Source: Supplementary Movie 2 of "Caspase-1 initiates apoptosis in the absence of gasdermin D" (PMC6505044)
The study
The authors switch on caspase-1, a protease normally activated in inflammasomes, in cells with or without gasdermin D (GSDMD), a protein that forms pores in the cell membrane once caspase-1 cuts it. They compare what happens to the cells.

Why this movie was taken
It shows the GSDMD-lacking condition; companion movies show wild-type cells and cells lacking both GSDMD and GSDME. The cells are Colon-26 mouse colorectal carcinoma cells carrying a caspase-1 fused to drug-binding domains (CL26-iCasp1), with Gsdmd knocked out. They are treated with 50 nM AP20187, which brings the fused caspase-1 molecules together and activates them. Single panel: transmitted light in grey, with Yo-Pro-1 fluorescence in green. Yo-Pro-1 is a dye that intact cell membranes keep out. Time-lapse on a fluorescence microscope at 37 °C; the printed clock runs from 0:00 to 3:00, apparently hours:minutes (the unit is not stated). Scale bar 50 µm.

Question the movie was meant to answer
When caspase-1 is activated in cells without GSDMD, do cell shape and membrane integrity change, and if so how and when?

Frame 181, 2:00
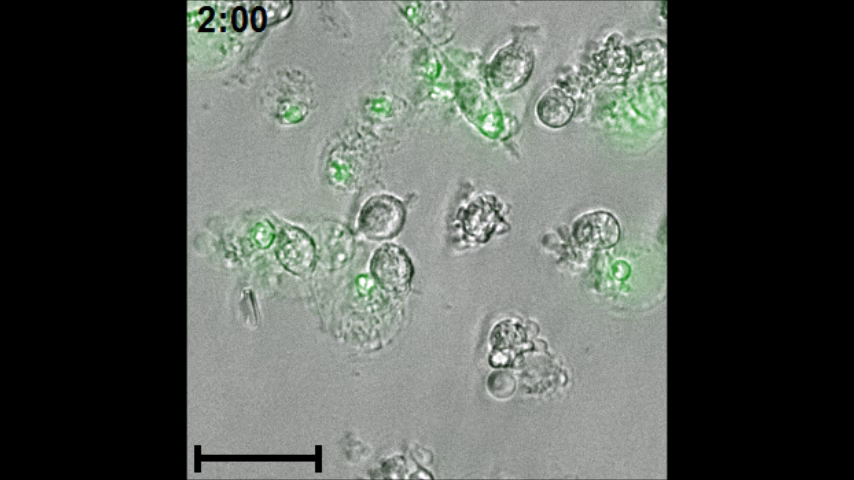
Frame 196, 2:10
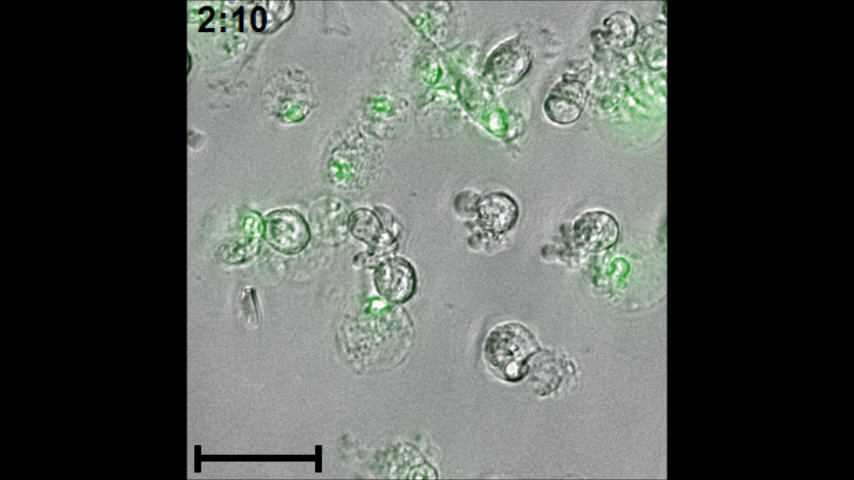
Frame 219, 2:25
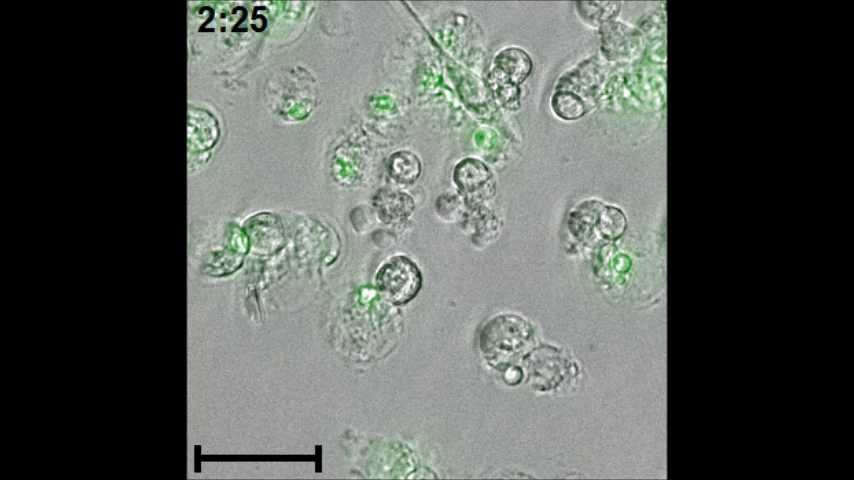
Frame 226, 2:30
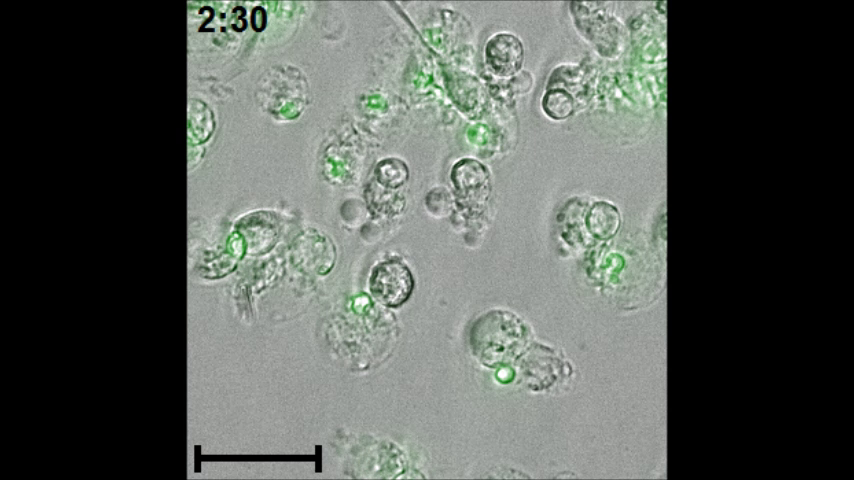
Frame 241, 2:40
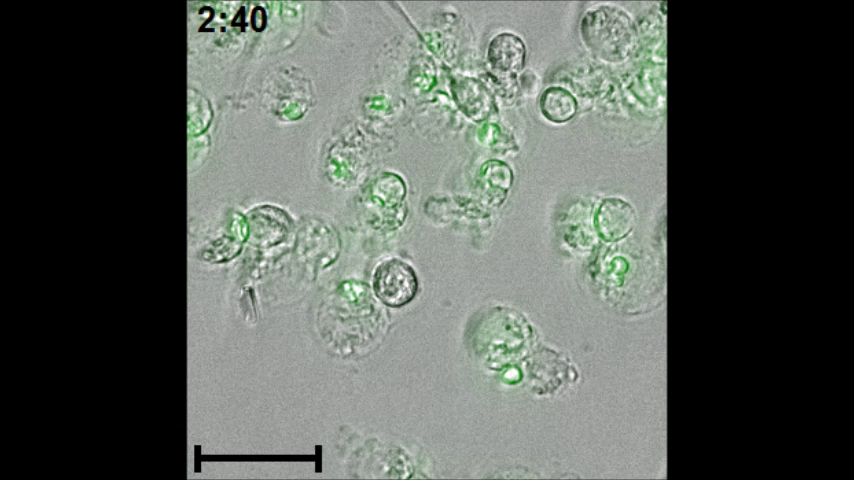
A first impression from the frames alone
Late-dying cells sort into one smooth, sharp-edged sphere and a separate granular body. After a short burst of blebbing, at least five cells reach a similar polarised state: one smooth, dark-rimmed sphere, a granular mass beside it, and often a few pale blebs. Random apoptotic fragmentation should give variable numbers and sizes of pieces. Repeated sorting into two unlike parts suggests that contents are segregated, perhaps the nucleus and dense cytoplasm pushed into one compartment and organelles left in the other, or one large bleb taking over most of the cytosol. The sphere's identity is unknown. Without gasdermin D, a slower death may leave time for this sorting.

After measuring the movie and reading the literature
Dying cells split into sphere and granular body
In one movie of cells lacking gasdermin D, 10 of 13 followed cells formed a smooth-edged ball beside a lumpy body within about ten minutes of blebbing, whether they died early or late, and the ball may often hold the DNA, though no DNA-specific marker was used.

What the sphere contains is untested: there is no nuclear or organelle marker, no 3D and no blind count. What follows separates what is seen from that.

Cells without gasdermin D die by apoptosis when caspase-1 is switched on. The reader saw late-dying cells end as a smooth sphere beside a granular body and proposed that slow death leaves time for sorting.

The form is real. The isolated central cell is whole at 1:55, blebs at 2:00, and by 2:10-2:20 is a dark-rimmed ball about 17 µm wide on a granular mass. Of 13 blebbing cells that I followed, 10 show such a pair at some time, one is unclear and two do not. One of those two is a named example. Only seven keep the pair to dye entry or the end, and three briefly have two lobes. 'Smooth' describes the outline, not the interior.

It is not a late trait. Cells that bleb at 0:15 show the lobe by 0:20, then draw it back. The wait from blebbing to dye overlaps in early (25-50 min) and late cells (30-55 min), and the sphere appears within 0-10 min. Slow death is therefore not supported as the cause.

Without both gasdermins D and E, four cells show the pair, one from about 0:25 to the end. In wild type, none of about 12 dyed cells shows it, at whole-field zoom. So gasdermin E is not needed in the cells seen. That lysis ends the state is an inference from one movie per genotype.

Yo-Pro-1 entry gives a partial test. The sphere's signal rises 4.6, 3.2, 2.0, 1.6 and 1.1 times as much as the granules' in five cells, but ratios change with frame (the third is about 1.2 at 2:40), and a thicker sphere would look brighter. Two spheres shrink to bright bodies about 9 µm wide; one swells instead. I infer, at about 60%, that the nucleus usually lies in or against the sphere.

In the passages I read, the paper reports blebbing, fragmentation and secondary necrosis, not this form; its supplementary stills contain similar bodies. Fig. 3 was not opened. The nearest opened paper shows non-random exclusion of DNA from monocyte beads; organelle relocation is reviewed. What is left is a new setting for a known kind of event.

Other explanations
1. A large bleb takes over clear cytosol without the nucleus (about 25% as the general rule). For: C and F keep pale interiors, and C gains dye equally. Against: pale blebs form a separate class that takes little dye, and D and E brighten and shrink.
2. Random fragmentation with picked examples (about 20%). For: 2 of 13 without it, 3 with two lobes, 4 transient, no blinding. Against: 10 of 13, plus Movie 3.
3. Overlap or focus (under 5% for A and the Movie 3 cell in a check, each isolated and followed from one cell; higher for C, F and the upper-right group).
4. Slow or late death caused by GSDMD loss (about 5%). Against: early cells do it with overlapping lags. Wild-type cells barely bleb, so they do not test time alone.
5. Two daughters or a binucleate cell separating: possible for the dumbbell at 0:10, not for A.

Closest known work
Nearest opened: PMC4490561 (passages). Apoptotic monocytes keep DNA in the main cell body and exclude it from beaded protrusions, 'not a stochastic process'. Same: non-random separation of nuclear material in apoptosis. Differs: monocytes, small beads. Left as new: only the large sphere-plus-granules form in caspase-1-driven carcinoma cells, with content unproven.
PMC3972681 (passages): organelles relocate and are packed into blebs whatever the stimulus; no two-body form in the passages read.
Not opened, title or abstract only: PMC8508646 (force and nuclear collapse), PMC5663759 (apoptotic body contents), PMC6288192 (GSDME does not limit disassembly), PMC7190276 (caspase-1, Bid, secondary necrosis).

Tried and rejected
Automatic circle finding missed in many frames; unused. Pre-dye sphere/granule ratios run 0.58-2.04 on background values; meaningless. Texture did not separate sphere interior from granules. The undyed control circle was contaminated by a dyed neighbour and gives only a background range. Repeated frames only pad playback. Movie 3 has different contrast and almost no dye in dying cells, so sharpness was not compared and content cannot be tested there. Wild type was not viewed close up. Two searches for the named form found none in titles or abstracts; closed papers are not covered.

